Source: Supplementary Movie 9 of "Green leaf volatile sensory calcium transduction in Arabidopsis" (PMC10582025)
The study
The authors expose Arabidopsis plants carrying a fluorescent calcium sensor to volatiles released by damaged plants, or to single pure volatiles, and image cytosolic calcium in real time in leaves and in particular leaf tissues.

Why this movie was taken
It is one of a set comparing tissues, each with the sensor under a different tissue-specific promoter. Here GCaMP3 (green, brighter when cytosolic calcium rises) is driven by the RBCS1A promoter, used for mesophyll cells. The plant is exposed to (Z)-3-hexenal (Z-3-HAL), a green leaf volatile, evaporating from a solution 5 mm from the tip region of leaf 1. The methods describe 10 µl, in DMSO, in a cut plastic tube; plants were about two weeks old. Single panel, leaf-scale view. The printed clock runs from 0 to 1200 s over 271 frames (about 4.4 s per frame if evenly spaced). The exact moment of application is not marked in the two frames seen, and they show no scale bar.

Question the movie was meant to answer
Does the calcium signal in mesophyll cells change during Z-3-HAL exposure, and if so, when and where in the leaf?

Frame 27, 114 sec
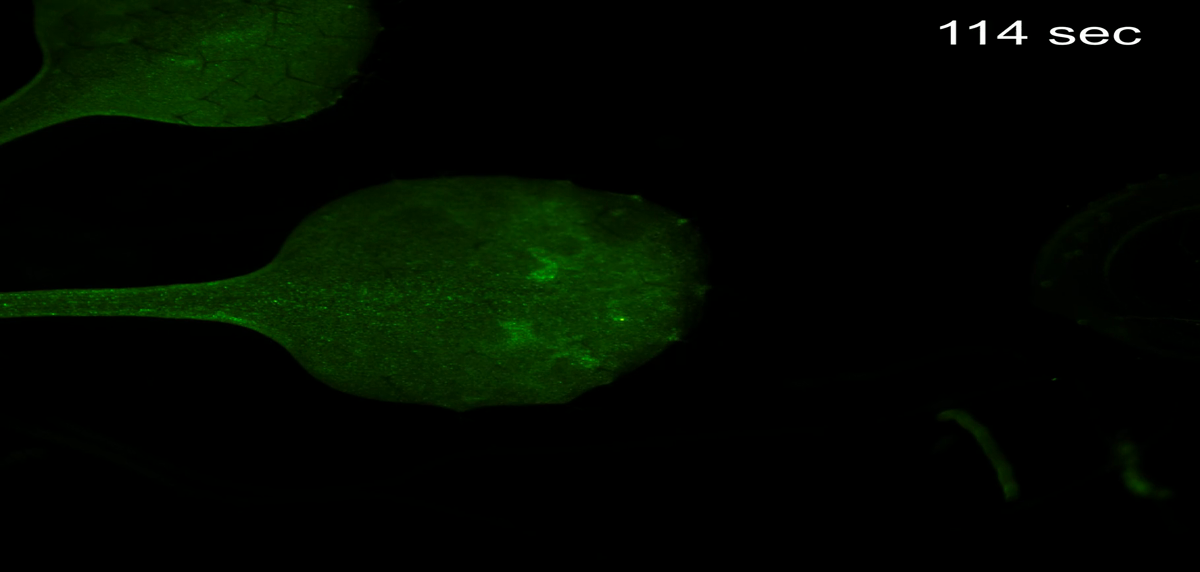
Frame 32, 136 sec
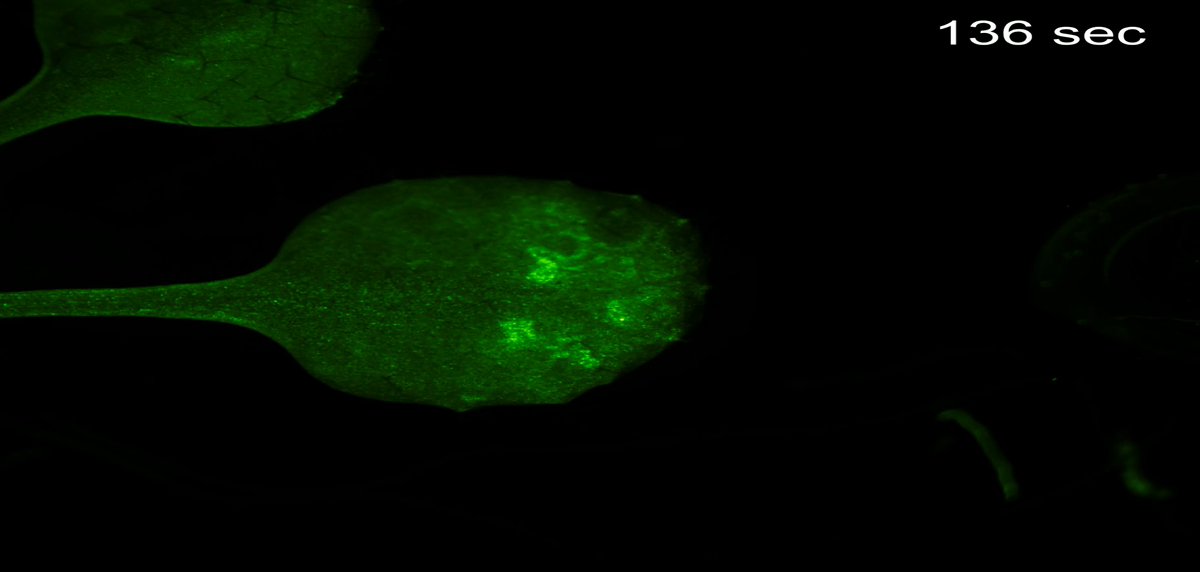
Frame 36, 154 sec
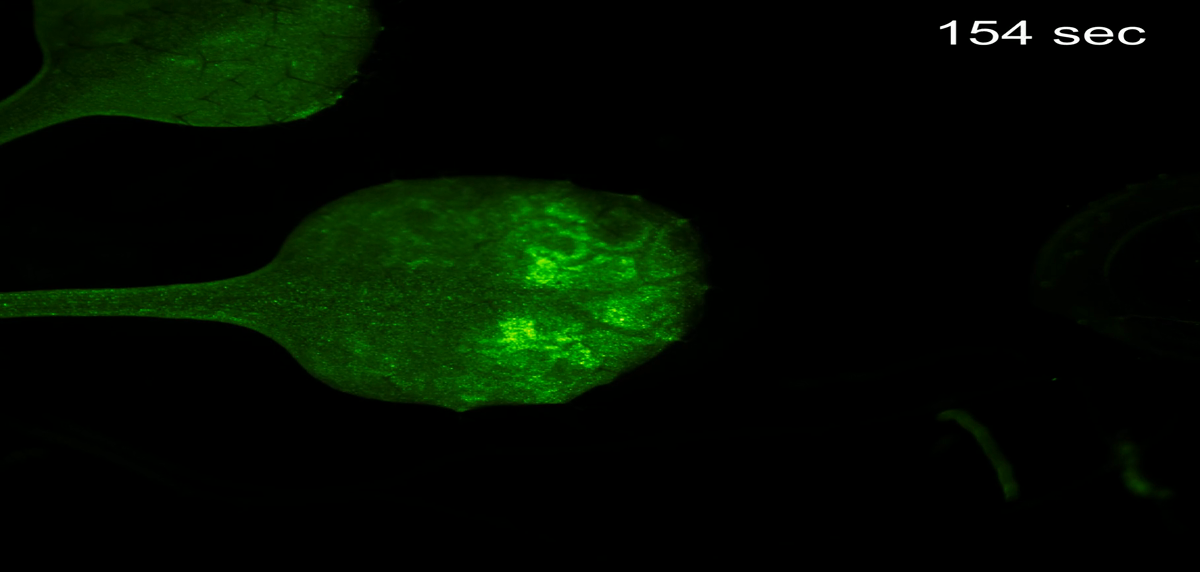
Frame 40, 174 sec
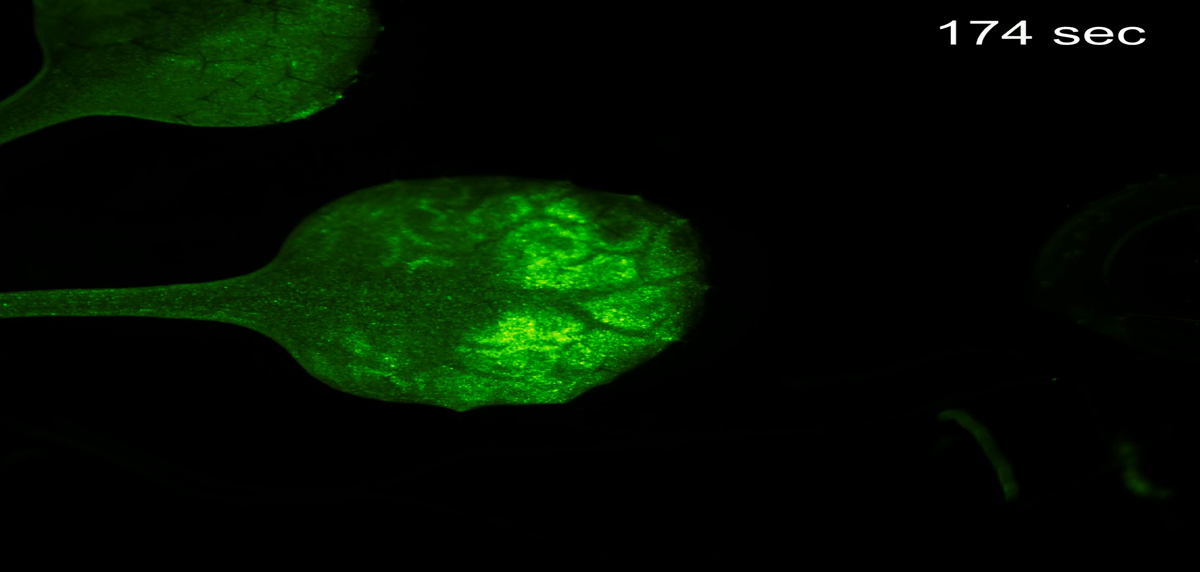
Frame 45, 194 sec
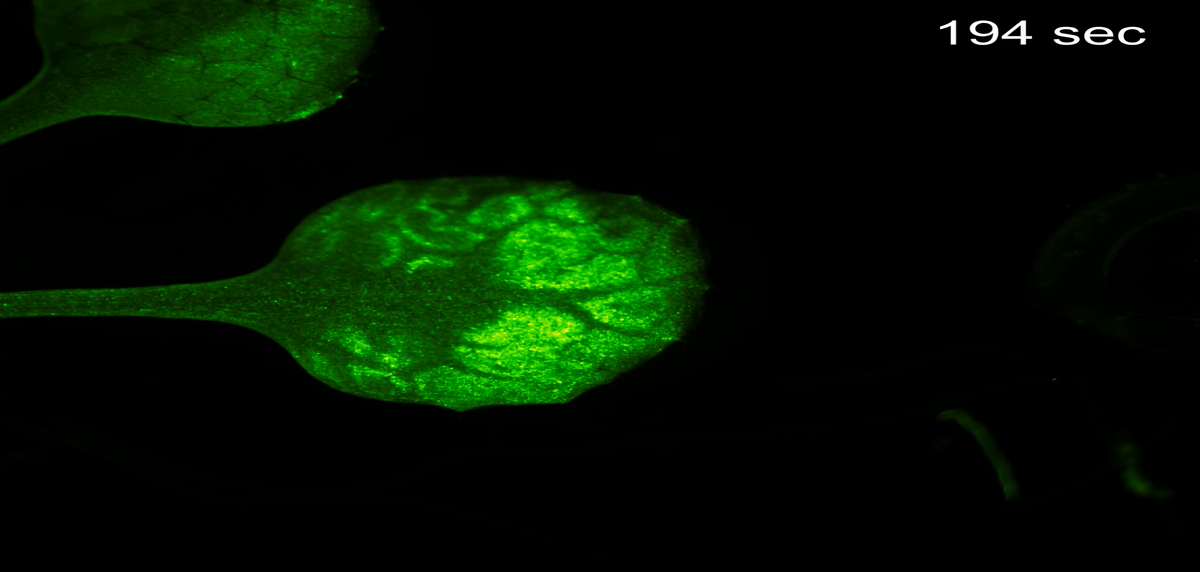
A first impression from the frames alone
One compartment's centre is last to rise, first to fall and last to rise again. Seen: at about 102-174 s a bright ring surrounds a dim centre. The centre fills by about 194 s, then empties from its middle and tip side by 222-290 s, leaving a C-shaped rim. It stays dim at about 450-600 s and fills again only during the sustained rise, at about 750-960 s. The surrounding vein-like lines are also late, so the first responders form a ring between vein and centre. Inference: a fixed local property (air space, stomatal supply, cell sensitivity, or a trichome base at the centre) may set both gain and duration. Short-range relay inward could explain the filling but not the early loss. Mechanical stimulation of trichomes is known to evoke concentric calcium waves in surrounding tissue, so ring-shaped domains have a precedent. The dim centre could also be raised or sunken tissue out of focus, but focus alone would not make it fill and empty while the leaf stays still.

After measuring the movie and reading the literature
A ring's late centre also fades late
In one leaf exposed to a damage-signal vapour, one patch of inner leaf cells lights up with calcium as a ring; its dim centre then lights up last, peaks highest, fades late rather than first as originally reported, and is slowest to start a second rise.

What could not be tested comes first: this is one compartment in one leaf, no second leaf-scale movie of this mesophyll line is listed, and nothing here identifies the cause.

In that compartment the mesophyll responds to (Z)-3-hexenal as a ring around a dim centre. The first reader's middle claim, that the late centre is also first to go dark, is wrong. The core half-rises at 173 s, the rim at 142 s. The core then peaks later (222 vs 196 s) and higher (dF/F0 6.7 vs 5.2), and half-falls later (280 vs 249 s). Against eight sectors of the rim it rises later and peaks higher in 8 of 8, and falls later in 6 with 2 ties. The dark hollow of the 'C' is another spot, on the ring's lower edge where firing began. The last claim holds: the core is late in the second rise, 724 vs 547 s, in 8 of 8 sectors.

The ring is lopsided. Rim sectors rise between 129 and 169 s, and on the base side core and rim differ by less than one frame, so a front closing from every side is not shown. Movement, clipping, repeated frames and simple gain do not explain the order.

How common is it? Of 12 automatically found late spots in this leaf, 8 fall late, 10 re-rise late and 7 also peak higher. Across the tip half, early onset goes with early decay (rho 0.77, partly forced) but weakly with early second rise (0.38), and late sites are not generally brighter (-0.15). No closed ring appeared in 5 of 5 other movies, which differ in tissue, vapour or scale.

I lean, at about 45%, towards local supply of the vapour setting the pace. A slowed rim trace fits the core better over the full movie, though a plain delay does as well in the first pulse at one point and the fit found no single clock. The paper's intermediate doses show a bump and later second rise (Fig. 5a), but lower doses give smaller bumps, whereas this core peaks highest. Inward relay is the main rival, at a plausible speed; cell-state differences remain possible.

The source shows the islands (Fig. 6b) but plots regional averages. Left as new is the order inside one compartment. Repeat leaves with stomatal and air-space maps at several doses would decide; supply predicts that higher dose shrinks the second-rise lag.

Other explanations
1. Inward relay or diffusing messenger, about 30%. FOR: apparent closure of about 0.2-0.3 mm in 31-39 s, roughly 7-10 um/s, near local wound/touch waves at 7.5-11.8 um/s (PMC9586480); the late fall removes the first reader's objection. AGAINST: the second-rise delay (178 s) is about six times the first; on the base side core and rim rise within a frame, so a front closing from all sides is not shown. The 129-169 s spread round the rim could itself be a wave crossing the patch. (My first version said the rim fired nearly together; a check contradicts that.)
2. Local cell-state difference (sensitivity, sensor level, tissue depth), about 15%. FOR: same site is late twice and peaks highest. AGAINST: similar baseline; pure gain fails.
3. Trichome-centred domain, about 3%. Known waves run outward at 1.0 um/s (PMC8904797); no trichome is seen in averaged crops, though one might not be resolved.
4. Focus, motion, clipping or display artefact, about 2%. Drift is small, no clipping, and the core changes from dimmer to brighter to dimmer than the rim.
Another or mixed cause, about 5%.

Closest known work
Nearest opened: PMC10582025 (source): same leaf and dose-dependent two-phase averages; left as new is the timing order inside one compartment.
PMC9586480 (opened): local calcium waves at 7.5-11.8 um/s, consistent with diffusing amino acids; similar speed, but outward from wound or touch, no vapour.
PMC8904797 (opened): concentric waves from trichomes; outward, after touch, 1.0 um/s.
PMC9303971 (opened): spongy mesophyll structure; no calcium.
PMC10286661 (abstract only): biphasic extracellular-ATP signature with spatial origin in root tips; other organ and stimulus.
PMC7332885 (abstract only): patchy stomatal pores in Vicia; no calcium.

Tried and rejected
'Centre falls first': rejected; later than 6 of 8 octants, tied with 2, the hollow being another spot. Gain-only: rejected. Pure delay: adequate for the first pulse at one of two points, poorer over the full movie. Strictly concentric closure: not supported on the base side. All compartments alike: rejected; 4 of 12 late spots do not fall late, including (644,321) and (594,341), which also re-rise early. Trichome origin: unlikely. Drift and clipping: insufficient. First centre (567,244) was off-centre and replaced. Other movies: 0 of 5 with a closed ring.

